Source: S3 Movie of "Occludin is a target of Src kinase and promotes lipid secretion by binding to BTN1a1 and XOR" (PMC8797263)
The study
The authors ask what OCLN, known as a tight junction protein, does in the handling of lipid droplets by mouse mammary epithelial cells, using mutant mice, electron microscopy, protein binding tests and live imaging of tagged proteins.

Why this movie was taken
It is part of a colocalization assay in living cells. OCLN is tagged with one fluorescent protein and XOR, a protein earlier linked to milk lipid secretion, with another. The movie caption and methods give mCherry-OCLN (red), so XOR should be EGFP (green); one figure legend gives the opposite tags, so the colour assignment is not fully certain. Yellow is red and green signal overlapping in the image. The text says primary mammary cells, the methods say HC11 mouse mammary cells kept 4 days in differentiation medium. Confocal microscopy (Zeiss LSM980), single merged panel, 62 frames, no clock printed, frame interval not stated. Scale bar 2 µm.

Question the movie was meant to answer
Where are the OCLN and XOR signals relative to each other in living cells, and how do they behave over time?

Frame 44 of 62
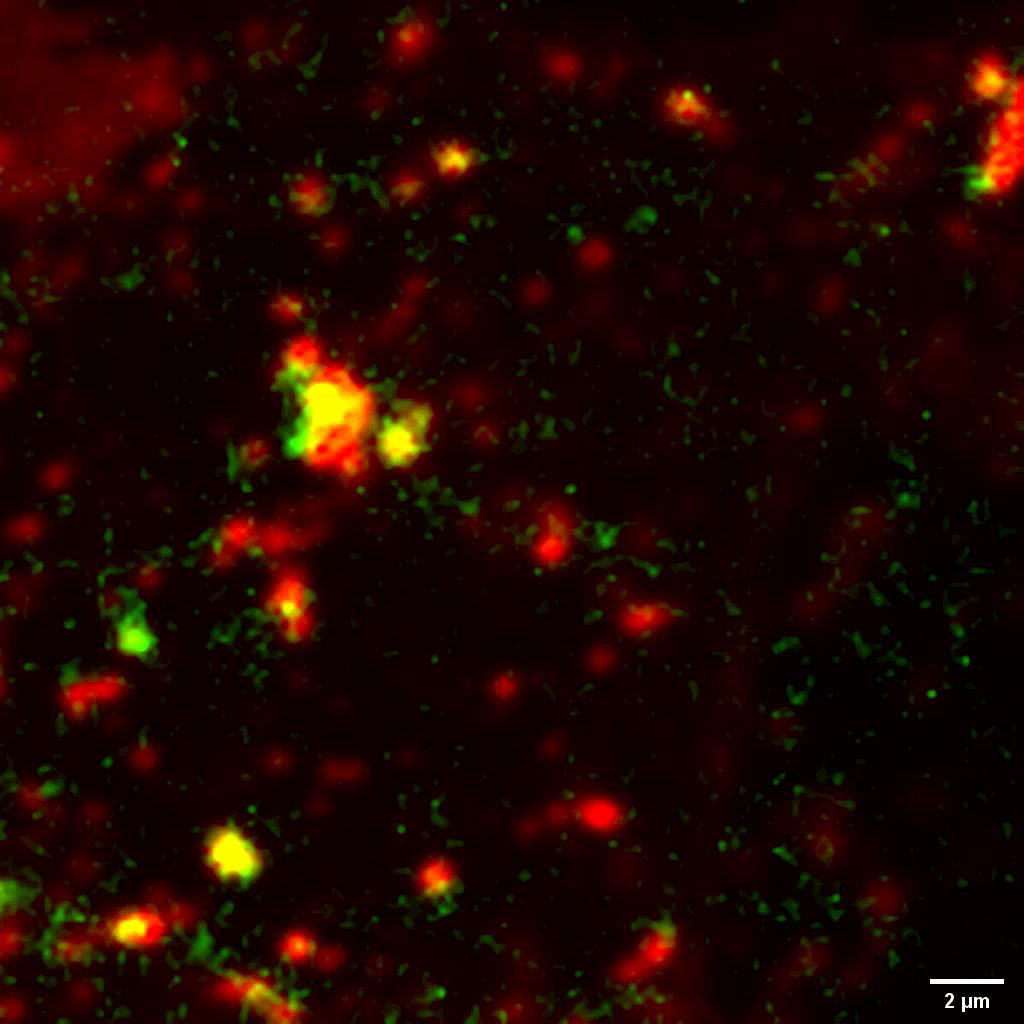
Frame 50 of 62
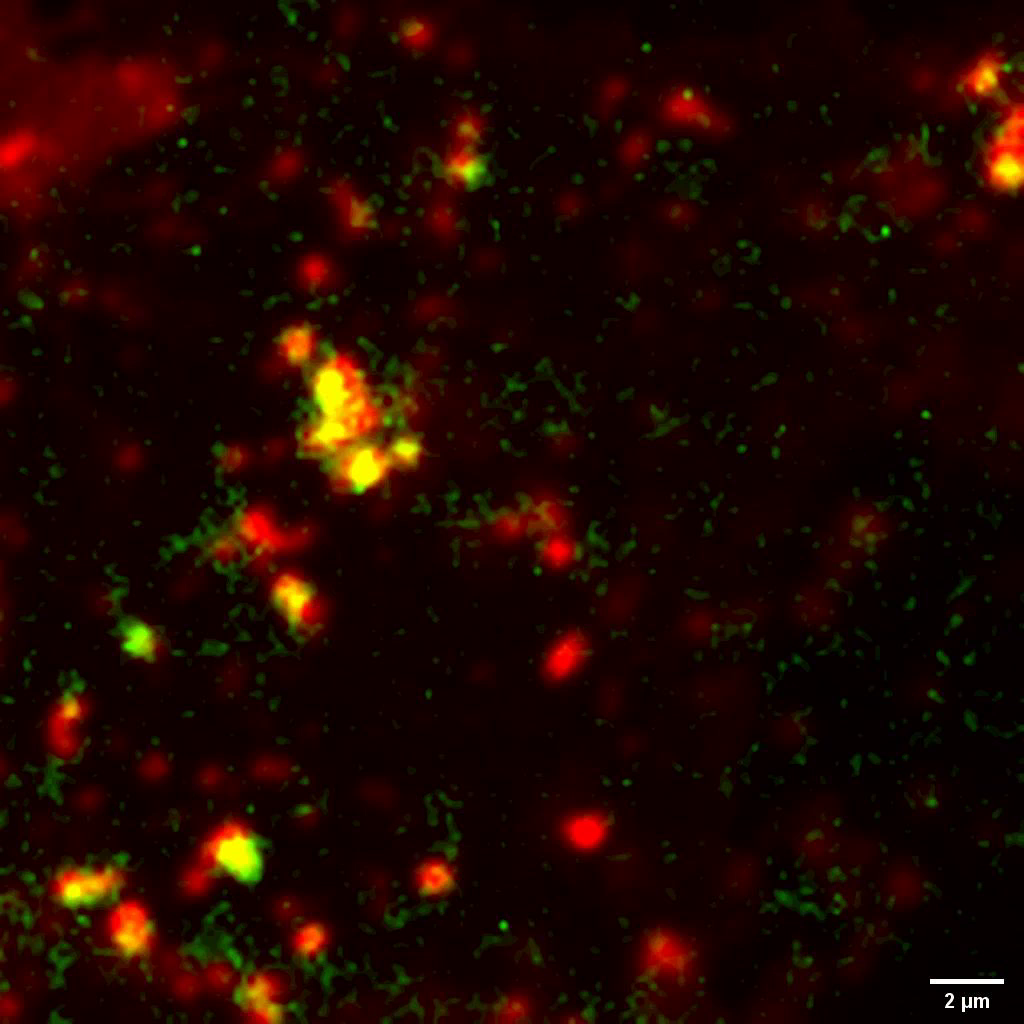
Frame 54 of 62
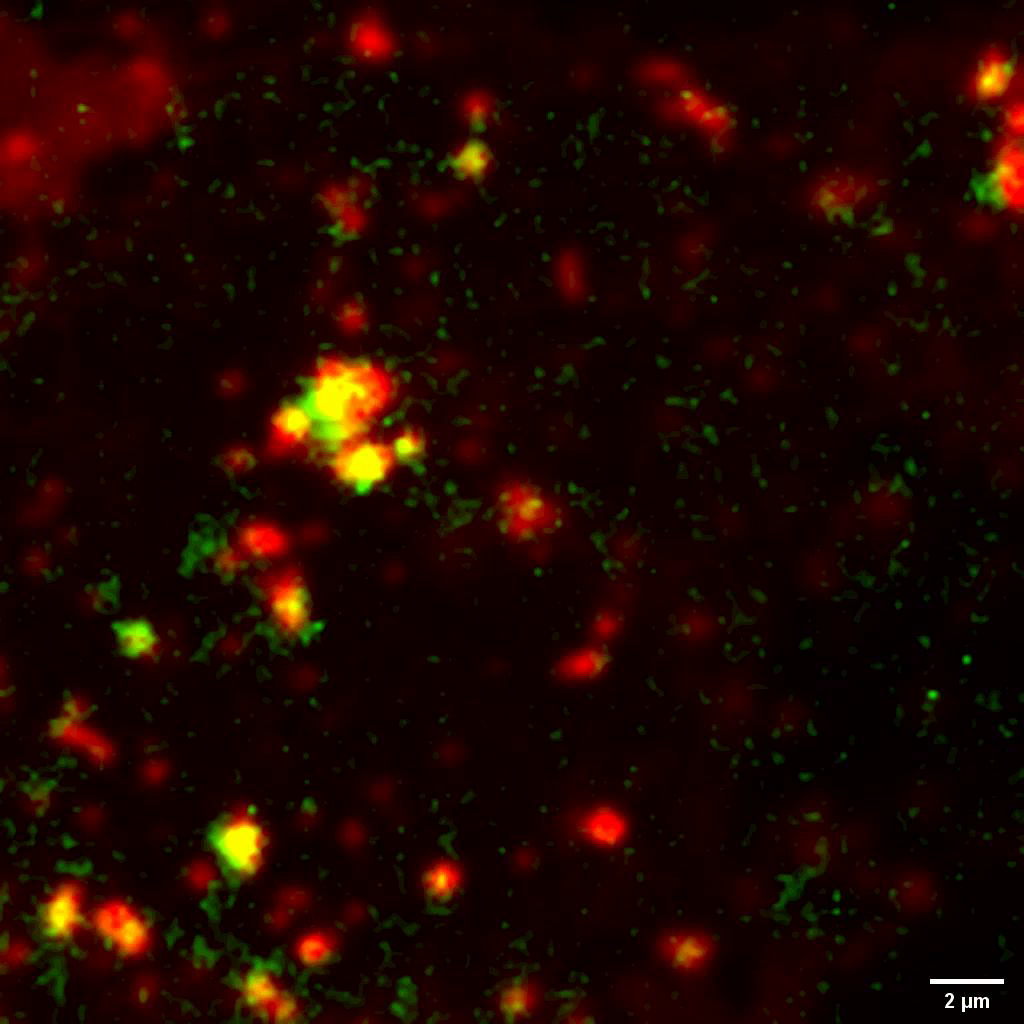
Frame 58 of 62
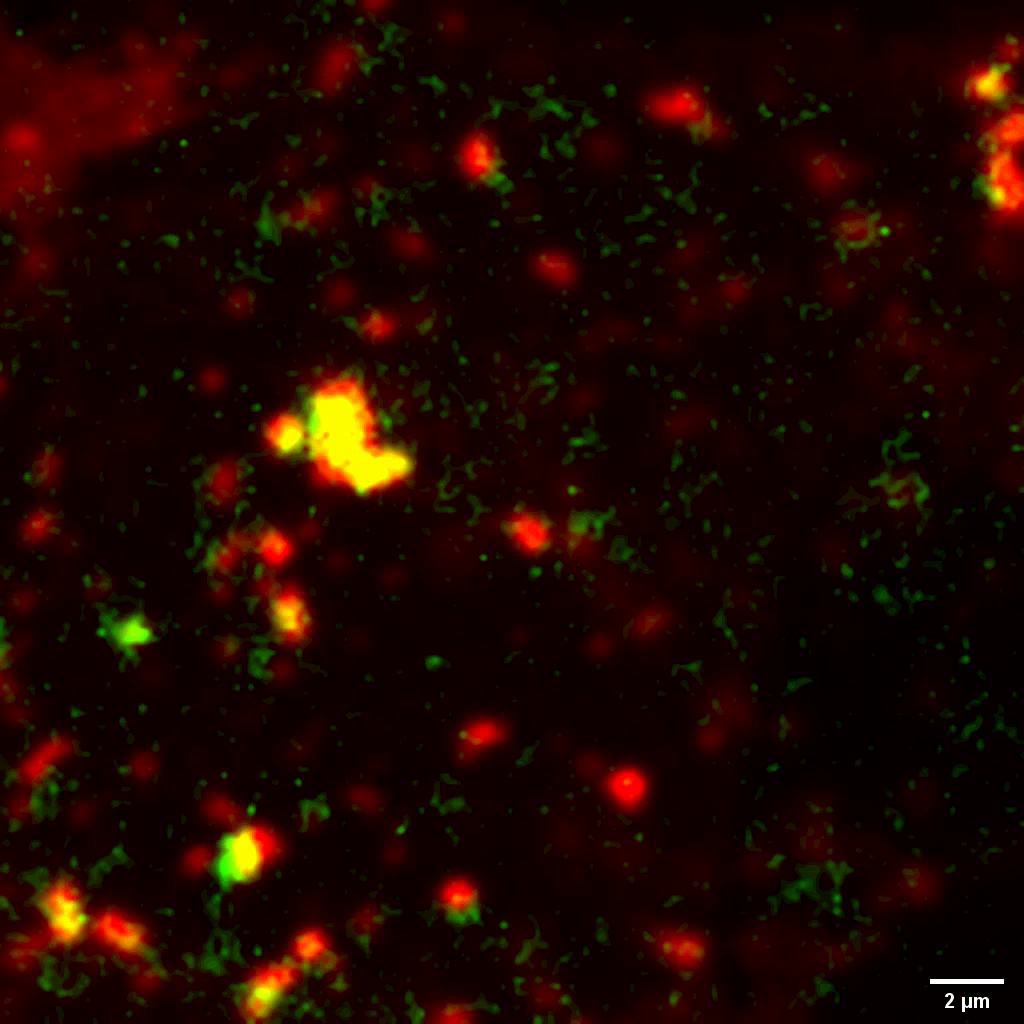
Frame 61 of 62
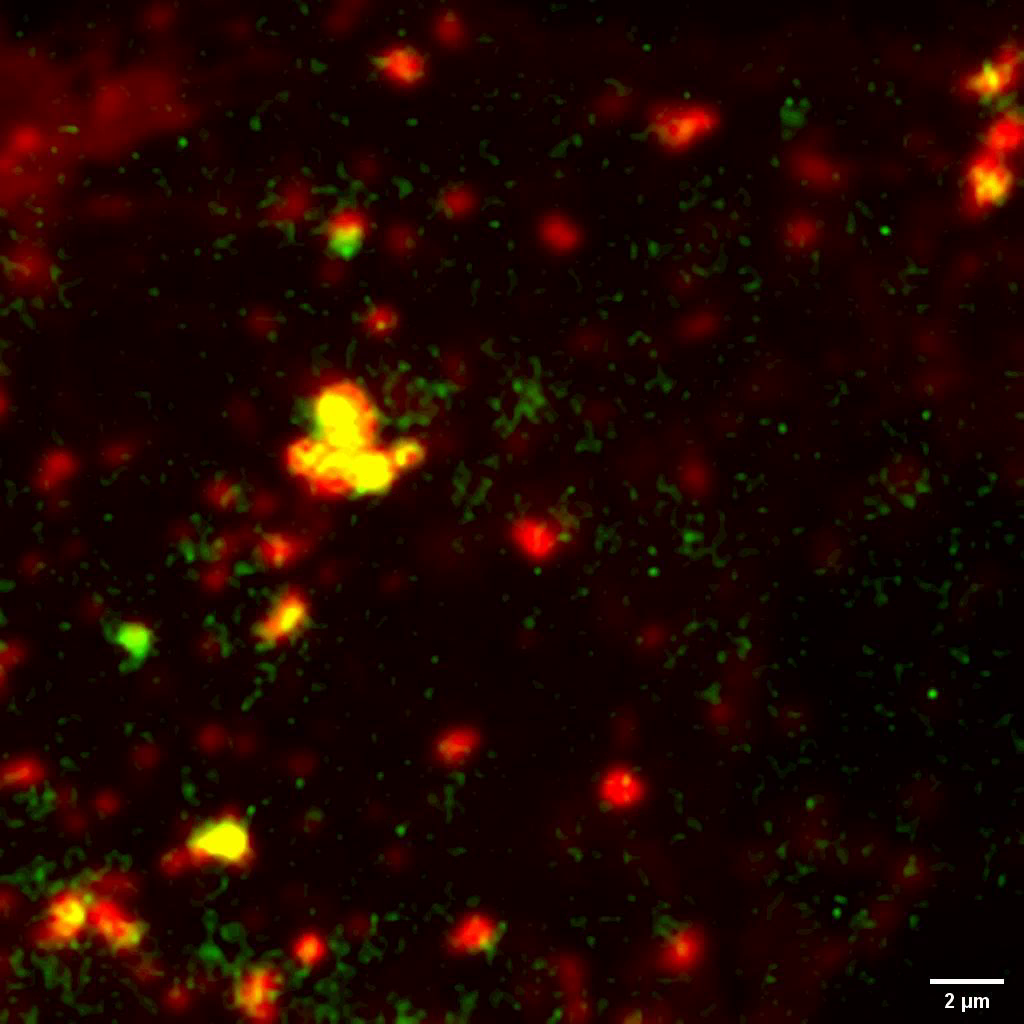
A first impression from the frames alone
The same OCLN satellite repeatedly puts out XOR-poor arms toward the main cluster. Seen: OCLN-rich arms or rods lie in this gap in frames 41 and 44. In frame 50 a short curved tail extends from the satellite, and in frame 51 it is longer and reaches the lower edge of the cluster, so it seems to build over two frames rather than appear in one as note 17 says. By frame 53 the strand is gone. A faint tail points toward the cluster again in frame 62. XOR stays weak along the arms. Inference: this may be a recurrent tubule that carries OCLN and leaves XOR in the body. In other cells, recycling endosomes sort membrane proteins into tubules. Such sorting could produce the many OCLN-only carriers and so help explain the lopsided sharing. Fast carriers smeared during the scan could mimic part of it.

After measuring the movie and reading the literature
A brief occludin strand between two vesicle clusters
Once in the movie (1 of the 5 episodes examined), an occludin-rich body grew a strand that reached a neighbouring vesicle cluster over two frames and was gone in the next; the strand holds almost no XOR, but the body it came from has little or none above its surroundings either, so sorting of the two proteins is not shown.

Two tests this claim needs cannot be run: there is no membrane or tubule marker, and the channels may not be simultaneous. The claim that the same body repeatedly extends arms came out weak: 1 of 5 episodes is a clear, growing strand.

That event is real in the pixels. In frame 50 a curved OCLN tail leaves the satellite and stops short of the cluster; in 51 red is continuous over about 3.4 µm, never below 64 on a background near 15; in 52 a stub remains. Matching Fig 6F to frames 1, 18 and 36 by eye gives about 1.7 s per frame (inference), so the tip moved at roughly 0.9 µm/s. Smear is unlikely, because a carrier moving 58-98 pixels per frame stays nearly round.

The other episodes are weaker. The rod of 41 is detached from the satellite; 43-44 show a short protrusion with a dim bridge; 61 and 62 a faint tail. Bridges occur in 6 of 26 frames: for wide gaps 3 of 13 against 8% for other pairs, for medium gaps 2 of 11 against 25%. Similar objects lie in the gap earlier. In the PLIN2 movie one smooth OCLN rod is clear, but most automatic candidates are rows of puncta, which keeps a row of puncta a serious rival here.

The sorting idea is undecided. For it: at matched red, arms carry less green than the satellite's rim in 6 of 6 frames, and about 1 grey level where proportion would give about 4.6. Against it: the satellite lies in a green mesh that does not extend over the arms, and in frame 51, the clean event, the body has no green above that mesh. Most dim red puncta read near zero green anyway, and green has roughly halved by then. Where XOR is measurable, in the tail of frames 31-36, it enters: 0.4-0.9 of the body's ratio, and below the rim in only 1 of 6 frames. Green also runs ahead of red on one fast carrier and in the BTN1a1 movie, though not in the PLIN2 movie.

The source passages report co-migration only; Figs 5, 6 and S4 show no tubules named as such. Short-lived Rab11 tubules are established in HeLa cells, and OCLN endosomes that bind FIP5 in HC11. What is left is one OCLN strand of a familiar kind; its identity, its cause and any exclusion of XOR are untested.

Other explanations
Strand: 1) row or train of dim puncta below resolution in a crowded gap (about 40%). For: puncta beside the satellite in 47-49 and 53, detached rod in 41, earlier objects in the gap, PLIN2 rows of puncta. Against: no dip in 51. 2) Scan smear (about 5%). Against: a carrier moving 58-98 px per frame has axes 32-41 by 28-32 px. 3) Strand sent out by the cluster (about 5%): fits 41, not 50.
Low XOR in arms: (a) display floor plus a body with little XOR of its own lying in a green mesh, about 60%: 61% of dim red puncta (R 60-90) show G<3. (b) real depletion, about 25%: arms below rim in 6 of 6 frames and mean green about 1.1 against about 4.6 expected in proportion; that ratio includes mesh in the body value. (c) channels taken at different times, about 15%: green ahead of red by 36-50 px in frames 15-17 but only 7 in 18 on one carrier; BTN1a1 movie slope about 0.24 frame; PLIN2 movie no lag, and the automatic test in the main movie is weak (0.13-0.25, zero for the fastest).

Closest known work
Nearest, PMC8353527 (passages read): control HeLa cells have short-lived GFP-Rab11 tubules from endosomes; only 6 of 325 tubules over 2 µm last beyond 100 s; recycling tubules carry selected cargo. Same: brief endosomal tubules of this size. Differs: no OCLN, no XOR, other cells.
PMC11321699 (passages read): HC11, OCLN vesicles about 1 µm overlap variably with RAB5, RAB7, RAB11 and TfR; OCLN binds FIP5. Same cell line and protein; no tubules or XOR in the passages read.
PMC4244031 (passages read): occludin in MDCK recycles at low level and overlaps Rab11 puncta, fixed cells.
PMC8219167, PMC5179261: abstract openings only.
Left as new: only a single OCLN-positive strand in a mammary cell; XOR sorting would be new but is not shown. None of six searches returned an OCLN tubule that excludes XOR.

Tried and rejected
Ridge detector and arm detector both miss the visible arms of 44, 50 and 51: not used for recurrence. Connectivity test catches 51 but misses partial arms such as 50. First rim control included the yellow body below and the cluster; replaced by a check, which still includes mesh. In a check the tail of frames 31-36 has green-to-red below its rim in only 1 of 6 frames (mean 0.103 against 0.056), so that tail does not exclude XOR; against its body it is 0.4-0.9. PLIN2 rod counts (178, then 144 with 101 called smooth) were dropped: by eye most are rows of puncta. No repeated frames; green mean falls from 13.5 to about 7 by frame 49, lowering XOR sensitivity in these frames.

